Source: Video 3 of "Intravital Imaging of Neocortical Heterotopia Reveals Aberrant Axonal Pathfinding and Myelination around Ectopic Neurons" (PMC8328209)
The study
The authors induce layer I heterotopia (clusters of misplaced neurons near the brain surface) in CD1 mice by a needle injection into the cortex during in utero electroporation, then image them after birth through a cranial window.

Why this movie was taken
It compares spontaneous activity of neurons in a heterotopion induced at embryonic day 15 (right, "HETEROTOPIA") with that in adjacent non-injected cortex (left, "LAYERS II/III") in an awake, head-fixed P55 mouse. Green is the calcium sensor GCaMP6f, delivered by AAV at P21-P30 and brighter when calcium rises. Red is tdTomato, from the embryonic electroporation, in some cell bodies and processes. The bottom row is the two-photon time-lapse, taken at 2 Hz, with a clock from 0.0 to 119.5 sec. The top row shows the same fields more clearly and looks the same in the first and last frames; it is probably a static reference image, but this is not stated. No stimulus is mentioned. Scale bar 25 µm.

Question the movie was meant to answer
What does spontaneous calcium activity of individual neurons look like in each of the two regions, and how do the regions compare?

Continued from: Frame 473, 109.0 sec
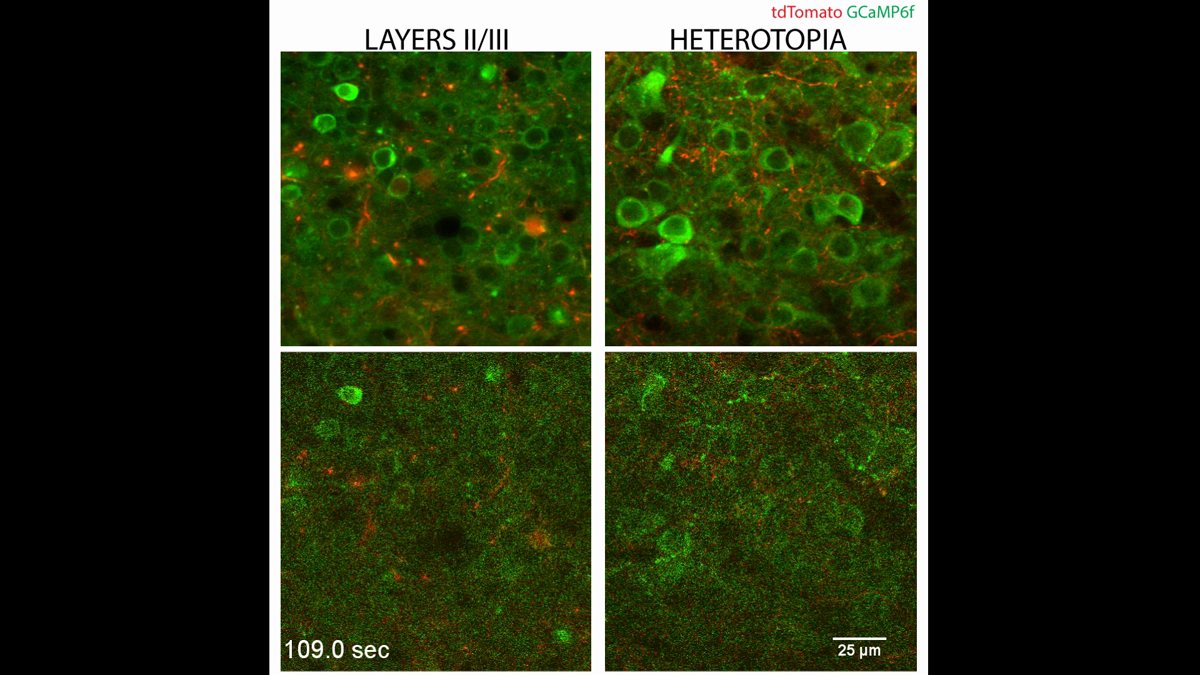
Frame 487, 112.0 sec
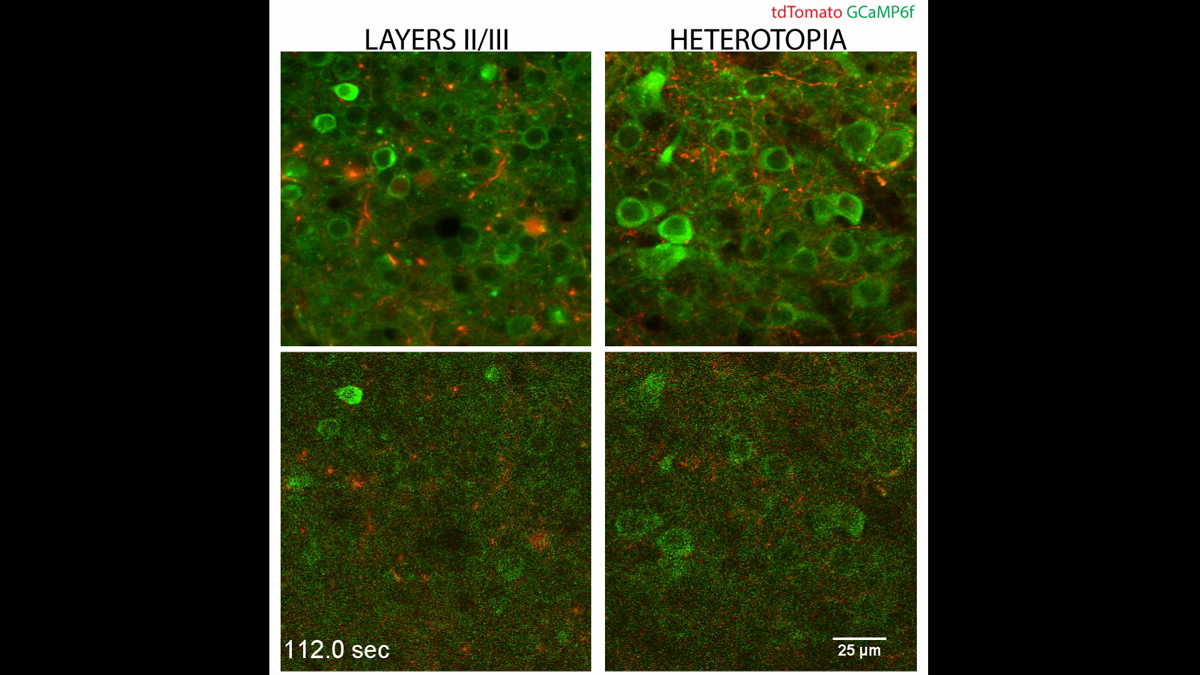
The heterotopic fibres are clearing their calcium, ending their strongest shared episode, and the cluster returns to small, separate somatic events. Beads in the upper cluster and around the large edge pair are weaker but still present at 110.0 sec, only traces at 110.5 sec and gone by 111.0-111.5 sec. A fall lasting over a second suggests several spikes in these fibres rather than one. tdTomato structures keep the same sharpness while the beads disappear, so calcium clearance rather than a focus shift explains their loss.

No cluster-wide discharge follows. The strongly expressing corner soma rises at 111.5 sec and dims, and one of the touching paired somata forms a modest ring alone at 112.0 sec.

In layers II/III, the recurrently active neuron has returned to baseline. The steadily visible soma reaches its highest level yet at 110.5-111.0 sec, about twice its usual contrast, and stays bright now, while an edge soma rises alongside it. A neighbour of similar brightness does not change, so this is probably sustained spiking in a few cells rather than a shift of the imaging plane.

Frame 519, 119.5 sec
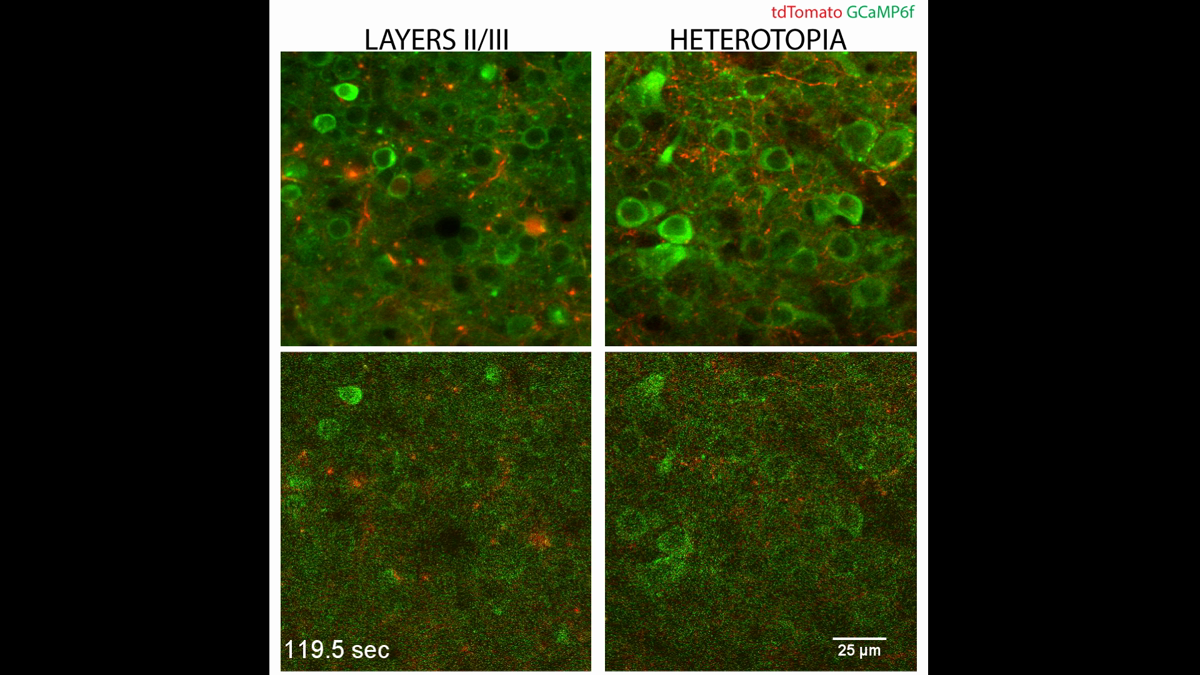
The two sequential layer II/III neurons fire once more within another brief rise in local activity, this time in the opposite order. The recurrently active second neuron is a clear ring at 118.0 sec and nearly gone at 118.5 sec, when its weakly tdTomato-positive partner forms a ring, almost lost at 119.5 sec. Both are probably compact bursts. Neuropil, an edge soma and a spot beside a tdTomato process rise at 118.5 sec too. Shared input can thus recruit the pair in either order, which argues against one driving the other. The steadily visible soma dims until 117.0 sec, then recovers.

The heterotopion is mostly quiet: the paired soma's ring is gone by 113.0 sec, and the soma that fired at 54.5 sec forms a small ring at 116.5 sec. At 119.5 sec beads in the upper cluster, the edge pair's rims and the strand at the brightest neuron all brighten together while the tdTomato mesh stays equally sharp, so another fibre episode is probably starting as the movie ends.

Overall, misplaced neurons are active individually, like those in layers II/III, without cluster-wide discharge. Two single fields cannot establish a difference in rate or synchrony.

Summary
In both regions, neurons that spike admit calcium through voltage-gated channels. GCaMP6f reports this as a brighter soma, and pumps and exchangers clear the calcium within about a second after compact bursts, longer when firing continues. Strong somatic activity was sparse and rotated among cells.

In layers II/III, one weakly tdTomato-positive neuron fired strongly at 14.0 sec and an adjacent one at 16.0 and 18.5 sec. The second fired more than a dozen times (including 2.5, 35.0, 49.0, 60.0, 66.0 and 80.5 sec), mostly without the first, which fired again at 41.5, 106.5 and 118.5 sec. Neuropil rises, the largest at about 14.5, 86.5 and 107.5 sec, probably reflect local input. A few bright somata varied slowly instead of bursting.

In the heterotopion, a pyramidal-like cell fired at 4.5 sec and again at 26.5-31 sec along its long process, a large corner soma at 47.5 sec, one soma with a process at 68.0 sec, three neighbours in turn at 75.5, 77.0 and 78.5 sec, and one soma twice at 85.0 and 87.0 sec. Beaded fibres brightened together repeatedly (about 27, 44, 46, 51.5, 59.5, 85, 87.5, 95.5, 99 and, most strongly, 109 sec; another starts at 119.5 sec), without cluster-wide discharge.

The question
The movie answers partly. It clearly shows that individual neurons in both regions are spontaneously active, with brief, mostly asynchronous somatic transients of similar time course. The best evidence is 14.0-18.5, 35.0, 41.5 and 60.0 sec in layers II/III, and 4.5-5.0, 26.5-31.5, 47.5, 75.5-78.5 and 85.0-87.0 sec in the heterotopion. The strongest somatic events were in layers II/III, while recurrent beaded fibre activity was more conspicuous in the heterotopion. Focus shifts explain little: tdTomato structures keep their sharpness in both fields, apart from the heterotopion's first 8 seconds. Rates, amplitudes and synchrony cannot be ranked: there is one field per region, low signal, sampling at 2 Hz and unequal sensor expression, and in population imaging with GCaMP6f most one- or two-spike events go undetected (PMC8060029). The neuropil of the two fields shows no correlation, but they may not have been recorded simultaneously, so their coupling remains unknown.

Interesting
First, heterotopic fibres around somata brightened repeatedly while most of those somata did not. Sites in the upper cluster, around the large edge cells and beside the brightest neuron rose and fell together (r about 0.85-0.94), so they are probably one fibre group or share one drive. Calcium in boutons reports spiking in incoming axons (PMC6664352), but dendrites remain possible. I am confident the calcium rises are real, less sure of fibre identity. Axon-targeted GCaMP and faster volumetric imaging, then electron microscopy, would test this.

Second, two adjacent layer II/III neurons fired in one order at 14-16 and 106.5-107.5 sec, in the opposite order at 118.0-118.5 sec, together at 12.5 and about 56 sec, and often separately. The close events mostly fell within neuropil rises, so shared input is likelier than one cell driving the other; my confidence is low. Longer recordings with shuffled event times, plus paired patch recordings, would test coupling.

Third, the large heterotopic edge cells seemed to rise together, but that signal is mostly beads on their rims. One cell itself filled clearly at 69.5 and 95.5 sec, and its partner never did so distinctly. At about 18 µm across, against roughly 11-13 µm for layer II/III somata, they may be a distinct cell type. Targeted patching with dye filling and laminar markers would test this.

